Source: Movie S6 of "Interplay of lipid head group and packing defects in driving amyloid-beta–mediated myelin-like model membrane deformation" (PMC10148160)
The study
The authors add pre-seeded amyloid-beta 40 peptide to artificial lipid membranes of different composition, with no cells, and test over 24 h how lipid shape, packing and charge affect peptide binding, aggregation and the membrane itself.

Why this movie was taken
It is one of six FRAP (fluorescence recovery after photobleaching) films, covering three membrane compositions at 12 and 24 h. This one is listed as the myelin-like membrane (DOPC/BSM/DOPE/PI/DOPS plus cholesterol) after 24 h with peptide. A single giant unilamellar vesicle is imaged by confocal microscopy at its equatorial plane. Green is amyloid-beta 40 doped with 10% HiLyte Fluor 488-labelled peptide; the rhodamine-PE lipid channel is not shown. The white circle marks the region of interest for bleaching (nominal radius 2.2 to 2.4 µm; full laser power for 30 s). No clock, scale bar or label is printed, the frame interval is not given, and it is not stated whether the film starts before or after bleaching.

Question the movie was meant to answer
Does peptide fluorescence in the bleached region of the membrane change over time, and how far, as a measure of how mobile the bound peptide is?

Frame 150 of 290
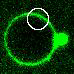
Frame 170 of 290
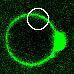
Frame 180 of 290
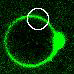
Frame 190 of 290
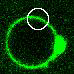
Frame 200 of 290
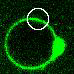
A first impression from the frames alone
A peptide-rich corner appears to travel one way around the rim, away from the mass. A small outward corner lies beyond the mass's foot at frames 150 to 180. It is then seen farther round at 190 to 200, blunt near the pole at 215, at the pole by 220 to 223 and just beyond it at 240 to 248. The mass turns only slightly, so in-plane rotation cannot account for a path of several micrometres. One reading is a peptide cluster or small coated bud that left the foot and slid on the fluid bilayer. The sequence starts close to the foot and a second bump lies between mass and point at frame 240, so repeated shedding is conceivable. It is weakened by the nearly smooth exposure around frame 232 and by long gaps between exposures; different buds entering the focal plane could mimic one moving object.

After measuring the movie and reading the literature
One small peptide bump shifts around a vesicle
In one film of one artificial membrane bubble, a small bright peptide bump is seen at changing places along the edge over about ten exposures, ending farther from a large peptide clump, which fits a small aggregate drifting over the surface but could also be a ridge turning through view.

What cannot be tested comes first. The film has one colour, one plane and no clock, so it cannot show whether the bump is a membrane bud, a peptide particle or a ridge crossing the plane, nor where it came from.

What is seen is one bump on one vesicle. The file has 30 distinct exposures, and the bump stands out in nine of them: 16 to 23 and 25, at z of 5 to 13. The far rim never exceeds 3.8. In exposures 1-15 nothing passes 4.3, although synthetic bumps of comparable strength were recovered 92-100% of the time; fainter ones would often be missed.

The first reader's path is mostly right, but not one way. The bump goes inward from 48 to 37 degrees, then outward to 100. Six of eight steps are outward, which a coin could give (p = 0.14), although the overall order is stronger (p = 0.002, on a track chosen because it looked ordered). It is missing at exposures 24 and 26, and weaker second peaks appear. From exposure 18 its separation from the mass rises from 33 to 92 degrees while the mass moves about 11. A compact mark on a rigid, rolling vesicle could not do that.

The reading I favour, at about even odds, is a small aggregate wandering over the outer surface. Assuming one second per exposure, as Figure 6 suggests, its apparent mobility is 0.62 square micrometres per second, with a wide range of 0.19-1.16. Several measurements go against this. Simulated random walks at 0.55 cover the distance in only 1.4% of runs. The one wandering aggregate in Movie S1 is about sevenfold less mobile. The mass also loses about 4 pixels of outward reach between exposures 17 and 18, just as the corner strengthens, so turning or reshaping occurred. I looked for a strand joining foot and bump and found no excess in five of six exposures, but a ridge outside the plane remains possible. So do successive buds and slow directed transport.

None of the other five movies shows a bump leaving a mass. Of the figures opened (1, 4, 6, 8), none plots such motion, and supplementary images could not be displayed. Particles diffusing over giant vesicles are already known (PMC10214445). What remains is a single amyloid example. Shedding from the mass is not shown, because the bump is first seen away from the foot. A two-colour volume recording would decide between particle, bud and ridge.

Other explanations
1. A long ridge, strand or tail from the mass sweeping through the plane as the vesicle turns about the axis through the mass: about 0.22. For: the mass's outward reach drops from 12.5-13 px (exposures 15-17) to 8.5-9.5 px (18-22), well inside the picture edge, so turning or reshaping happened as the corner strengthened. Test run: between foot and bump there is no excess in the plane in 5 of 6 exposures with enough gap (outer z -3.3 to -0.3; exposure 17 alone +2.4), so no in-plane strand joins them. This does not exclude a ridge out of the plane.
2. Several buds entering the plane in turn: about 0.15. For: gaps at 24 and 26, weaker second peaks. Against: ordered strong peaks, one above z 5 at a time.
3. Directed transport (flow, drag or membrane pulled by the mass): about 0.1. For: low random-walk tails. Against: first two steps inward, sign test p 0.14; no flow tracer.
4. Noise, fit or compression artefact: about 0.02; far-rim and synthetic-bump controls oppose it. 
In-plane rotation: excluded as the only cause (11 deg against 54-63 deg).

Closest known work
Nearest opened: PMC10214445 (passages): synthetic dumbbell particles brought to giant vesicles diffuse over the surface before wrapping. Same: a particle moving over a giant vesicle. Different: no peptide, no amyloid mass, tracked at 59 frames/s. Left as new: one amyloid-coated example, with identity unknown.
PMC10148160 (source, opened in passages): same vesicles, static masses and tubulation; no bump motion.
PMC8517973 (passages): tethered liposomes diffuse on a flat supported bilayer under flow.
PMC8153238 and PMC9293637 (search abstracts only): amyloid-beta on liposomes by cryo-ET; review of lipids in fibrils; neither abstract describes aggregate motion.
No closer amyloid case found in ten title/abstract searches, which is a limited search.

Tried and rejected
Repeated frames; noise; in-plane rotation and a compact bump on a rolling rigid vesicle; in-plane strand from foot to bump, not found in 5 of 6 exposures. Drift: not established (sign test p 0.14). Withdrawn: my earlier 1/8! ordering argument (it ignored the two inward steps and counted weak exposure 27) and a vesicle-wide bleach-recovery D of 3.5 um2/s as support, since wide bleaching, exchange and turning confound it.

